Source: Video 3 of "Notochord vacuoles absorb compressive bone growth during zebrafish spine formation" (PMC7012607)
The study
The zebrafish notochord is a rod with a core of large vacuolated cells, each holding one fluid-filled vacuole, a lysosome-related organelle, enclosed by a sheath. The authors use live imaging and genetics, including a mutant in the kinase gene dstyk, to ask how these vacuoles are made and what they do while the spine forms.

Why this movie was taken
It is the wild-type recording of vacuole biogenesis, for comparison with the mutant. A living wild-type embryo, 48 h post fertilization, is embedded in low-melt agarose and filmed by light sheet microscopy (20x water-immersion objective). Green is GFP-Rab32a, which labels vacuole membranes; in the matching figure it is driven in the notochord by NFATC:gal4;UAS:GFPrab32. Single panel, with the notochord running vertically. The authors studied the 48 to 65 h window, when vacuoles are still forming in the posterior notochord. No clock, scale bar or orientation label appears in the frames shown; the frame interval and exact duration of this file are not stated.

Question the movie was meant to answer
How do GFP-Rab32a-labelled membranes in the notochord behave over time during vacuole biogenesis?

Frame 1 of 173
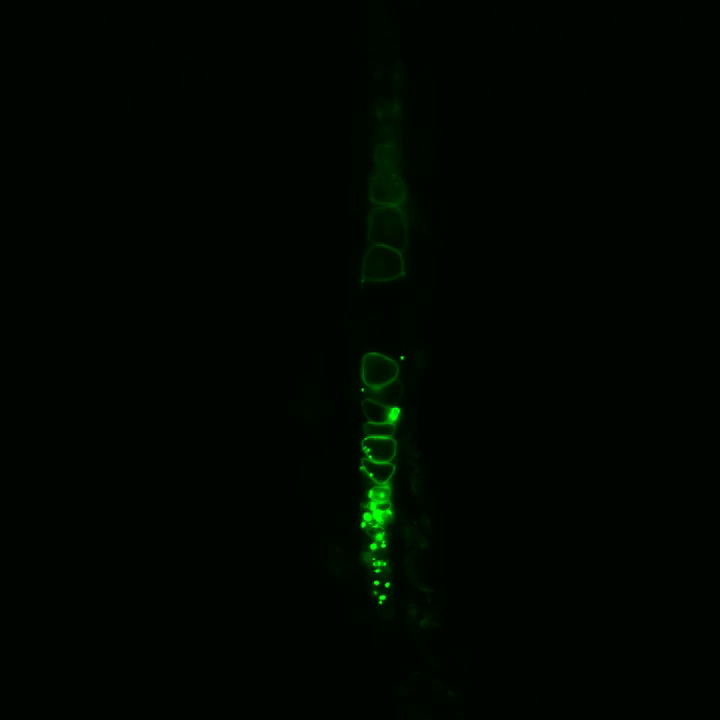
The zebrafish notochord stiffens the embryonic axis hydraulically: each core cell inflates one large fluid-filled vacuole, and the surrounding sheath resists the swelling, so pressure becomes stiffness and elongation. In other work, these vacuoles are built like lysosome-related organelles, by delivery of membrane and ion pumps, including the H+-ATPase, through late endosomal trafficking that depends on Rab32a. Ion uptake presumably draws water in behind it. GFP-Rab32a marks the vacuole membrane, so this wild-type recording can ask how small labelled compartments become one large vacuole.

Vacuole formation runs from head to tail, and the notochord already displays that sequence in space. At one end, cells hold single large vacuoles, each a thin Rab32a-lined rim around an unlabelled lumen, pressed against its neighbours. Next come smaller, flattened vacuoles, some with bright puncta at their edges, possibly vesicles about to deliver membrane. At the other end, which I take to be posterior, cells carry mostly compact, intensely labelled bodies, with only a few small lumens among them. These are probably pre-vacuolar compartments, dense in Rab32a because little membrane has yet been stretched around fluid. The unlabelled stretch between large vacuoles probably reflects mosaic Gal4 expression rather than missing cells. Whether the puncta fuse, swell or do both cannot be judged yet.

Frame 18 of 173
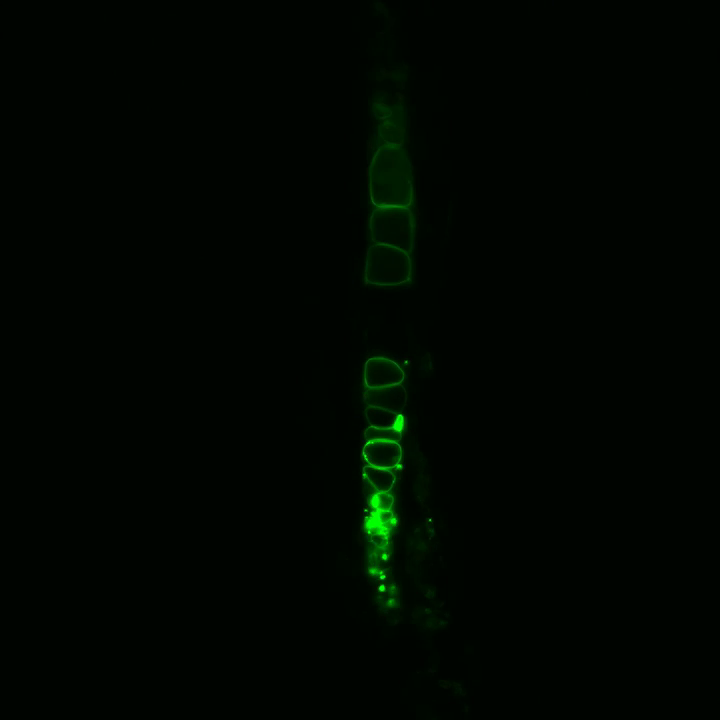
The youngest vacuoles at the transition zone appear to be gaining lumen. Next to the triangular vacuole, a small compartment that held diffuse Rab32a signal and a bright central spot now has a darker interior within a thin rim, with a dense body against one side; the lumen beyond it has become rounder. This fits fluid entry stretching a membrane-rich precursor, though a shift in the optical plane could contribute: a large anterior vacuole also gains a sharper, longer outline, too abruptly to read as growth.

The oval vacuole ahead of the triangular one is modestly wider, and the puncta along its rim rearrange, from a cluster on one side to scattered positions. They are therefore mobile compartments near the vacuole surface, probably late endosomal or lysosome-related carriers, but no fusion can be followed from start to finish. Farther posterior, cells still hold mostly compact Rab32a-rich bodies, so vacuole formation there has not visibly advanced.

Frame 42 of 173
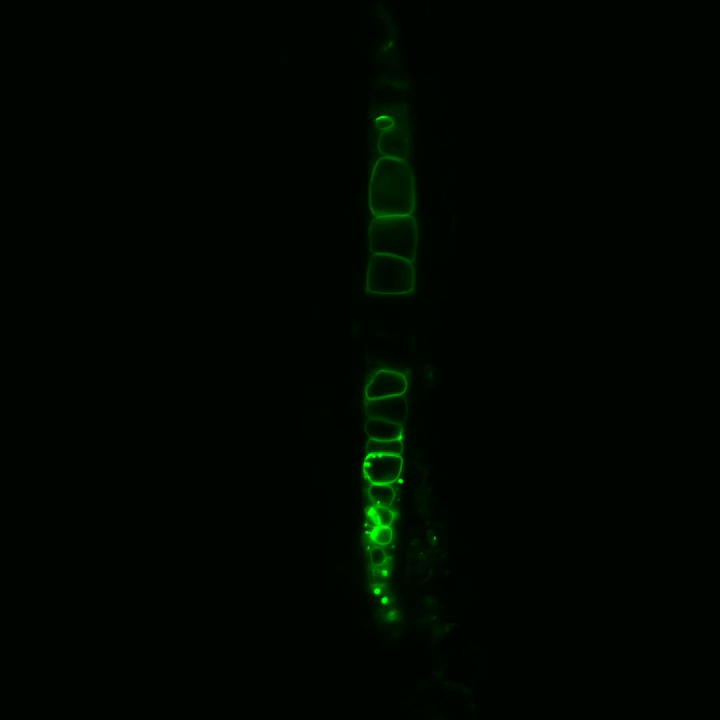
The lumen front is advancing toward the tail: fluid-filled compartments are replacing compact Rab32a-rich bodies in the transition zone. The small vacuole with the dense body at its side now has a clear lumen inside a complete, bright rim, and the next ring behind it, previously vague, has become distinct. Dense bodies persist beside these lumens, so vacuoles apparently begin inflating before all the labelled membrane is incorporated. The most posterior cells still hold compact bodies.

Among the mature cells, a small flattened ring just ahead of the large anterior vacuoles becomes distinct, and its far side builds into a bright crescent. Its signal more than doubles after frame 24, so labelled membrane is probably thickening or stacking there, though the anterior end had only recently come into focus.

The wedge of Rab32a-rich membrane beside a flattened vacuole dwindles to a small spot, mostly late in the interval. It may have been absorbed or dispersed, but it could also have left the optical plane, and that vacuole does not clearly enlarge. The oval vacuole becomes boxier with little net growth, while the triangular one behind it narrows and rounds, perhaps as neighbours press and repack within the sheath. Puncta keep redistributing along the oval vacuole's rim, still without a traceable fusion.

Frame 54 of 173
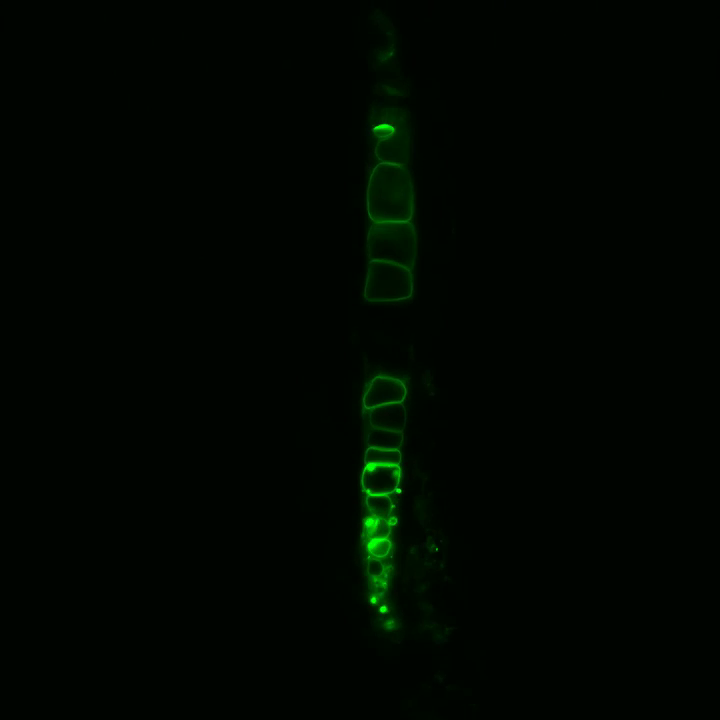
Rab32a-rich membrane around the young vacuoles is being rearranged faster than the vacuoles grow. In the boxy vacuole, the row of small puncta along its anterior rim gives way to a few larger bodies: one appears at the opposite corner and then becomes more diffuse, while another builds at the first corner. They bulge toward the lumen, so they may be membrane folds or clustered endosomal carriers rather than vesicles simply docking from outside. Clustering or fusion could explain the change, but their positions jump between time points and the vacuole barely enlarges.

Beside the young vacuole with the streak-like dense mass, a hazy patch brightens and then resolves into a small ring with a dark centre. This could be a precursor gaining fluid, though movement into focus could also reveal a compartment that was already hollow. One compact posterior body gives way to several smaller puncta, while its two bright neighbours stay compact, so progress remains uneven from cell to cell.

The large anterior vacuoles hold their size, but the flattened ring ahead of them brightens further and its lumen narrows toward a slit. This looks like a compartment being pressed flat between inflated neighbours.

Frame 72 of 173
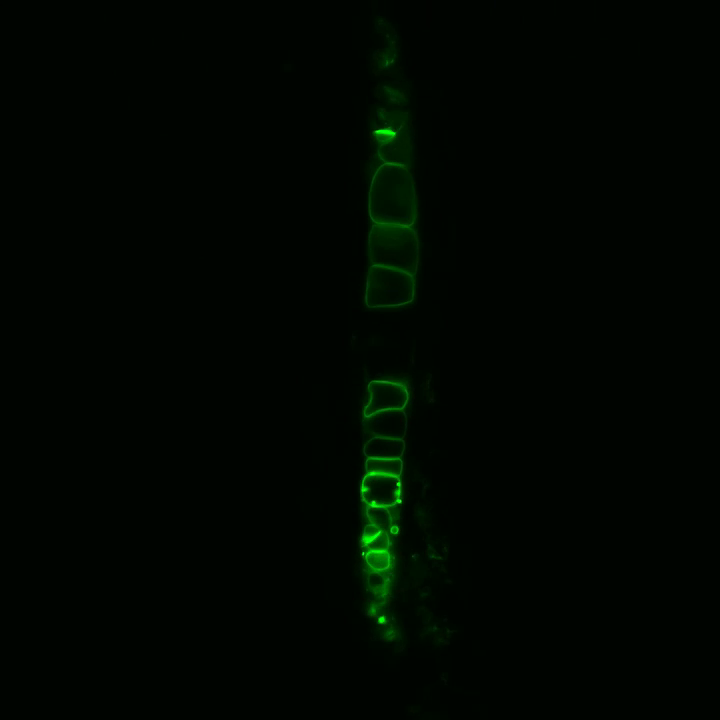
Young vacuoles are enlarging into one another and taking their shape from the contact. Behind the triangular vacuole, the hazy Rab32a-rich mass abruptly resolves into two lumens meeting along a bright diagonal boundary, which then persists. The earlier "dense mass" was therefore probably, at least in part, this membrane contact seen obliquely; the sudden appearance suggests tilting into view as well as growth. In the next vacuole, the dense side body spreads into a cap flattened against its neighbour, as if stored membrane is joining the surface.

The boxy vacuole's outline grows by about a tenth while its labelled bodies redistribute again: the corner mass spreads down the side wall, and the opposite one condenses, then breaks into smaller bodies.

Farther forward, the flattened vacuoles grow more, one widening toward the sheath, and the large anterior ones enlarge slightly. The posterior row moves tailward further than the anterior vacuoles do, so the stretch between them is lengthening, consistent with inflation driving elongation. The flattened compartment ahead of the large vacuoles loses its visible lumen and becomes a thick, bright plate, either squeezed shut or tilted out of view. The vacuole bordering the unlabelled stretch becomes indented on one side, perhaps by an unlabelled neighbour. One compact posterior body fades.

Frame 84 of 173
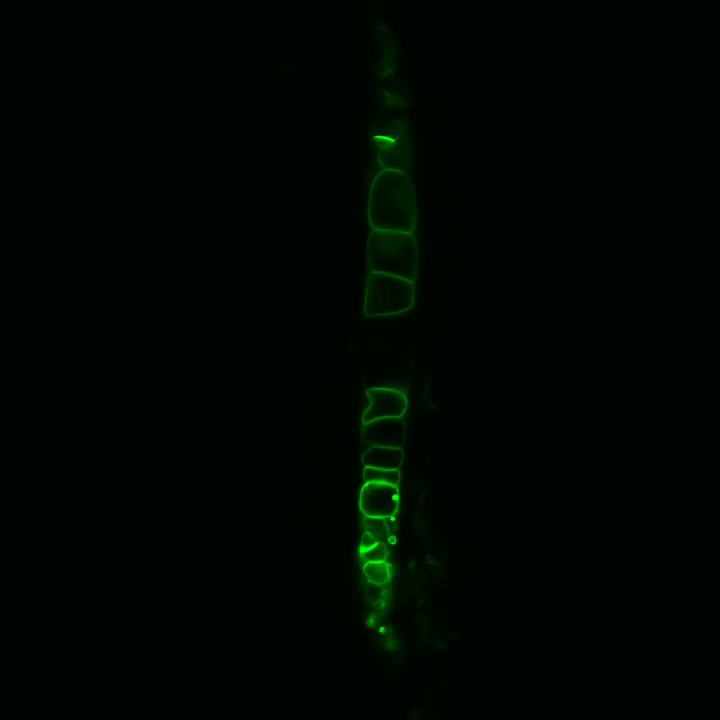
The boxy vacuole clears most of the Rab32a-rich bodies from its rim and lengthens by about a tenth along the notochord. Its scattered bodies first give way to an anterior cap and one large side body. The cap then thins into a broad band along the rim, leaving the side body as the only large one. This is what unfolding or fusion of stored membrane into the vacuole surface would look like, with fluid entry taking up the slack. However, the changes happen between time points and the length gain is small, so movement out of the optical plane remains possible. The small corner punctum ends up outside the rim, next to the vacuole behind, so at least some labelled compartments are separate from the vacuole membrane.

The small ring beside the younger vacuoles stays separate and barely grows, so a hollow compartment need not join or inflate promptly. This fits the study's companion wild-type recording, where a ring sits beside a vacuole for many time points before the two outlines become one. The young vacuole behind the diagonal contact widens modestly, while that bright contact persists. At the anterior end, the bright plate thins into a sheet between neighbouring vacuoles. The most posterior bodies remain compact.

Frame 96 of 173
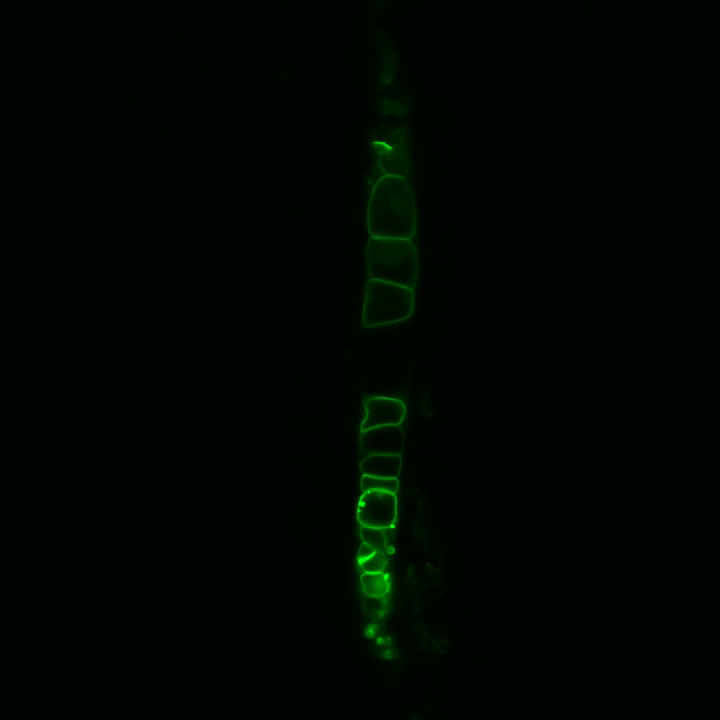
The boxy vacuole keeps enlarging, by nearly a tenth, while its Rab32a-rich bodies remain mobile. The large side body is gone from its place, a smaller one appears briefly on the anterior rim, and then a bright body with small satellites sits on the opposite wall. This weakens my earlier reading that stored membrane had been absorbed: the rim cleared only temporarily. Endosomal carriers circulating around the vacuole, or bodies drifting inside its lumen, fit better, though whether these are the same body cannot be established. By contrast, the punctum at the posterior corner keeps its place, perhaps held where neighbouring cells meet. The narrow vacuole directly ahead is no longer growing and has become slimmer since frame 66, so it may be giving way to its inflating neighbour.

A labelled body accumulates at the outer corner of the next young vacuole tailward of the diagonal contact and then elongates along its wall, while that vacuole becomes squarer. The nearby ring loses its dark centre, more likely by leaving focus than by collapsing. Posteriorly, one compact body gives way to several small ones, but no large lumen forms. The labelled row shifts tailward together, and the tissue beside it moves about three-quarters as far, so most of this displacement is shared movement of the tail rather than local inflation.

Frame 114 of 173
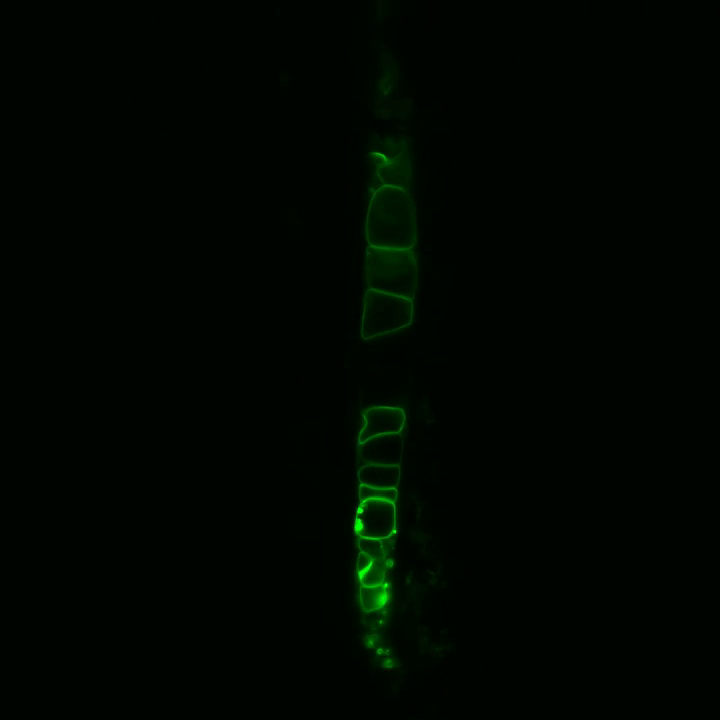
The boundary between two young lumens is fading, while the boxy vacuole's Rab32a-rich bodies gather along one wall. A thin labelled line joined the tip of the bright diagonal contact to the far wall, separating the vacuole just behind the boxy one from the lumen behind the contact. It is still traceable at frame 108 and barely detectable by frame 114. The two may be starting to merge, but a membrane tilting face-on would also fade. The contact itself persists, lengthens and tilts toward the long axis, and the ring beside it again shows a faint hollow centre.

In the boxy vacuole, a small group of bodies near the anterior corner enlarges and shifts tailward, then a large body forms midway and finally lies near the posterior end beside smaller ones. This resembles endosomal carriers clustering in the thin cytoplasm, although bodies may enter from other planes. The vacuole grows only slightly, and the narrow one ahead flattens further. The punctum at the opposite corner lags as the vacuole moves tailward, so it is not anchored to the vacuole.

The next vacuole gains a bright wall patch and extends a little, while the small dim lumen behind it flattens and is almost lost. Posterior bodies remain compact. The notochord shifts tailward nearly twice as far as the tissue beside it, so part of this is sliding past its neighbours. In other zebrafish embryos, expansion of anterior notochord cells pushes notochord cells posteriorly relative to adjacent tissue (PMC8327291).

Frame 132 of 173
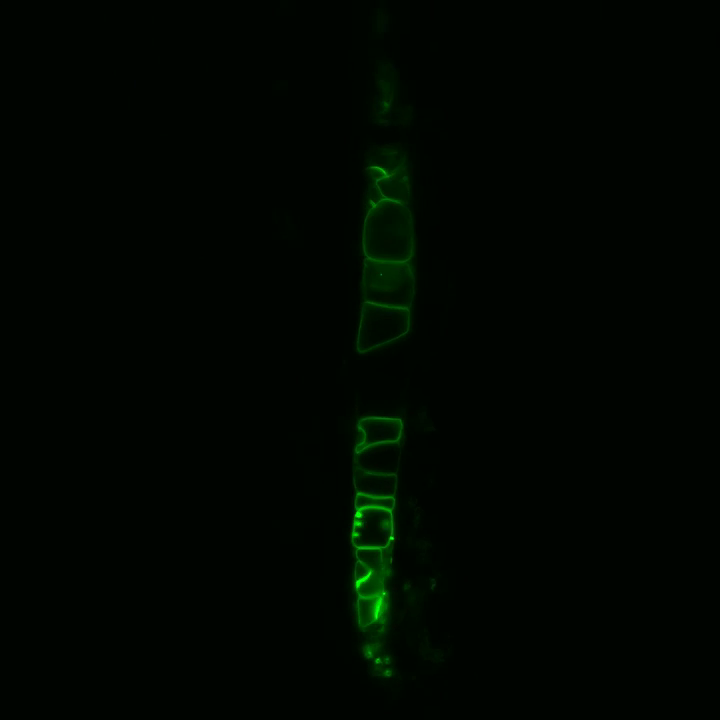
The cluster of Rab32a-rich bodies in the boxy vacuole's cell breaks up. The large body first gives way to a stacked pair, then the bodies spread until three are spaced along the same wall, projecting toward the lumen. The clustering I described earlier was therefore reversible, at least in part, and does not require fusion. Endosomal carriers moving in the thin peripheral cytoplasm would explain this, as would bodies tumbling inside the lumen. A blurred body also appears near the opposite wall, probably above or below the optical plane. The vacuole lengthens slightly, with no visible link to these movements.

Behind it, the line that separated the two young lumens is gone, and their outer wall runs on as one nearly straight line. The posterior lumen still has the brighter haze, with a step between them, so they may be separated by an oblique membrane rather than fully joined. The nearby ring fades; it could have merged or left focus. In the most posterior of the clear vacuoles, which lengthens modestly, the hazy wall patch sharpens into a narrow streak resembling the persistent diagonal contact. It may be closely apposed membrane turning edge-on rather than accumulating cargo.

The vacuole bordering the unlabelled stretch becomes more sharply notched, consistent with an unlabelled neighbour pressing in. Large anterior vacuoles hold their size and shift tailward at least as far as posterior cells, so this displacement is not local elongation.

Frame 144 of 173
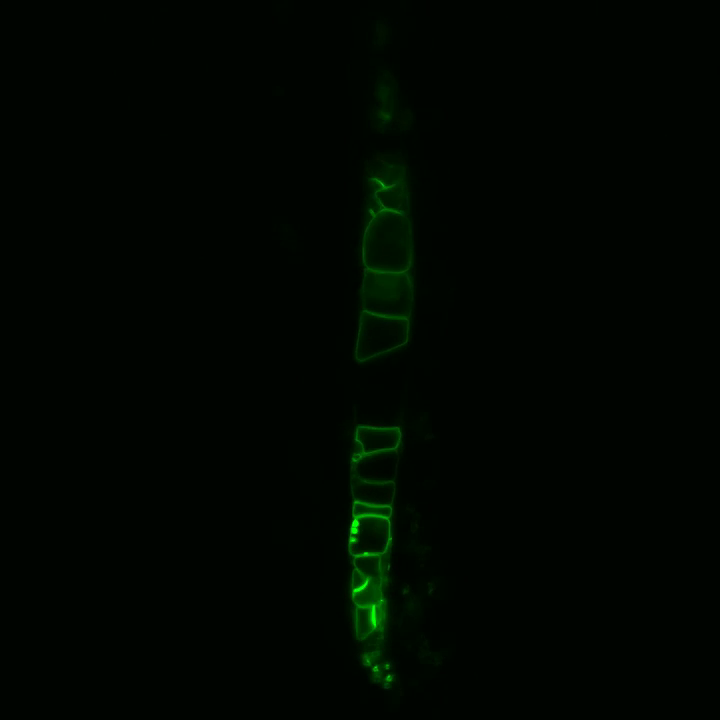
The boxy vacuole's Rab32a-rich bodies regroup without visible enlargement of the vacuole. The three on its side wall become rounder and brighter, then the front two come into contact while the rear one closes in and shrinks. They remain distinguishable, so this is clustering rather than demonstrated fusion. The blurred body near the opposite wall disappears. A new punctum appears on the posterior rim as the older one dims. That older punctum is now partway up the outer wall, because it has barely moved while the vacuole slid tailward past it. It therefore probably belongs to tissue at or outside the cell's edge, and the two cannot be linked.

The notch in the vacuole bordering the unlabelled stretch shallows, and a small Rab32a-lined ring appears at its corner with the next vacuole. My unlabelled-neighbour explanation may therefore be incomplete: a small labelled compartment, or folded rim, probably sits there.

The most posterior clear vacuole lengthens modestly, and its bright streak narrows and aligns with the long axis, again suggesting apposed membrane turning edge-on. Bodies farther tailward stay compact, without large lumens.

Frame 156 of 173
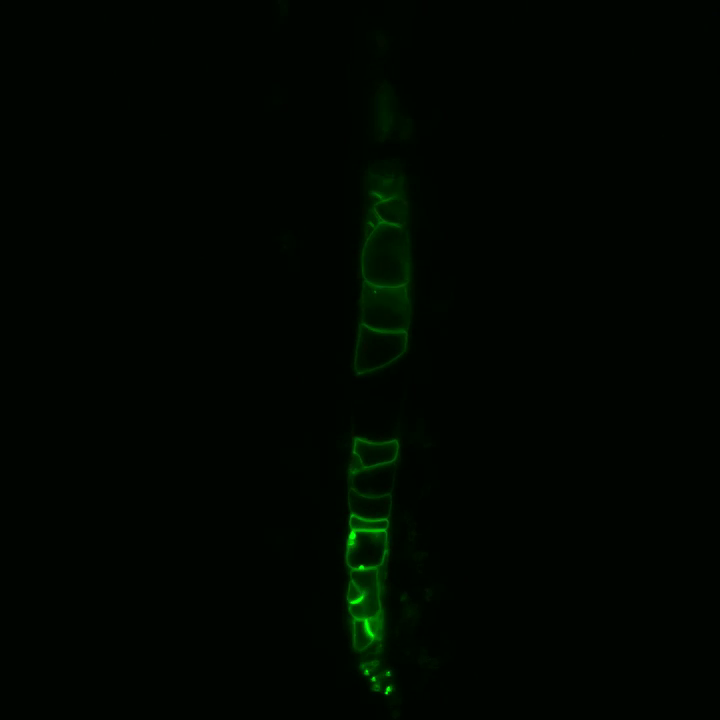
Two young lumens behind the boxy vacuole now look like one. The haze that had been brighter in the posterior lumen nearly evens out across the gap beside the bright diagonal membrane, no labelled boundary crosses it, and one continuous wall runs along both. With the boundary line already lost, this is the best candidate for lumen fusion so far, although a membrane lying face-on to the optical plane could look the same. The diagonal membrane now reads as one face of a wedge-shaped compartment pushing in from the side, with the lumen curving around its tip. In the most posterior clear vacuole, the streak tilts and curves, as expected of a flexible membrane sheet.

The boxy vacuole's Rab32a-rich bodies rearrange without feeding growth. Three are still lined along its side wall at frame 150, then only the front one and a smaller companion remain; the third may have fused or left the plane. The punctum on the posterior rim swells into a rounded bump projecting into the lumen, perhaps a docked carrier or a membrane fold. The vacuole's outline shrinks slightly, and its bowed anterior wall flattens against its neighbour.

The ring beside the notched vacuole gives way to a bright spot at the corner of a narrow wedge. The vacuoles shift tailward about twice as far as the tissue beside them, while the compact posterior bodies move slightly less. Bending could contribute, but the rod is probably still sliding past its neighbours. Those bodies show no large lumens.

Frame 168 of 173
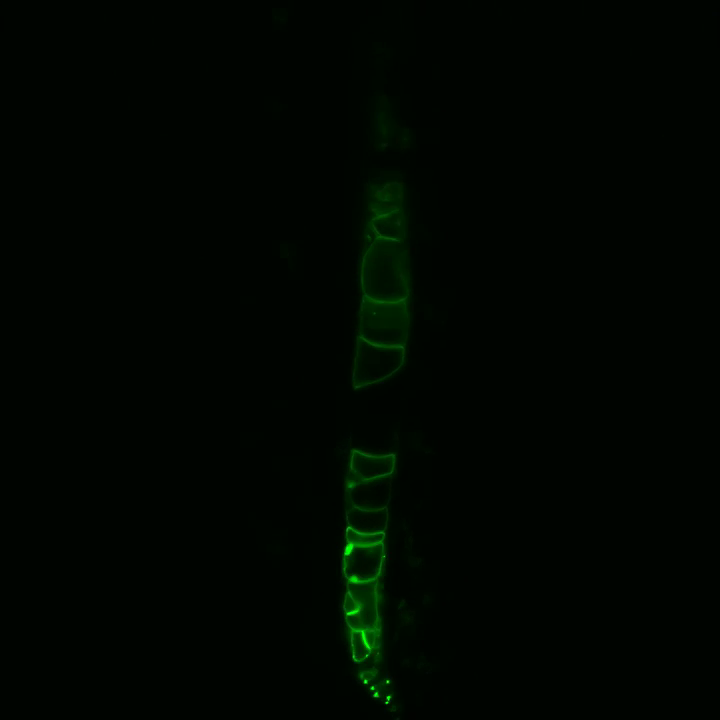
Rab32a-rich bodies in the boxy vacuole's cell consolidate, but the vacuole does not grow. The front body and its smaller companion give way to one elongated body along the side wall, still there at the next time point. They may have fused, though the merger falls between time points and two overlapping bodies could look the same. The bump on the posterior rim shifts toward the corner, then broadens and blurs. Its sideways movement favours a mobile carrier over a fixed membrane fold. A tiny punctum is again sharp at the outer edge of the opposite wall, closer to the front than before; it is probably the one the vacuole has been sliding past.

The joined lumen behind the boxy vacuole shows no labelled boundary returning, which keeps fusion plausible. The wedge-shaped compartment beside it persists while its bright face shortens. The bright spot at the corner of the notched vacuole remains.

The boxy vacuole's outline shrinks by a few percent, and the large anterior vacuoles shrink alongside it, so the notochord is probably tilting within the optical plane rather than losing fluid. The anterior vacuoles shift tailward slightly more than the posterior cells, so the row shortens a little in this plane. Resistance from uninflated tail cells, known in other embryos (PMC8327291), could contribute. The most posterior bodies remain compact, without large lumens.

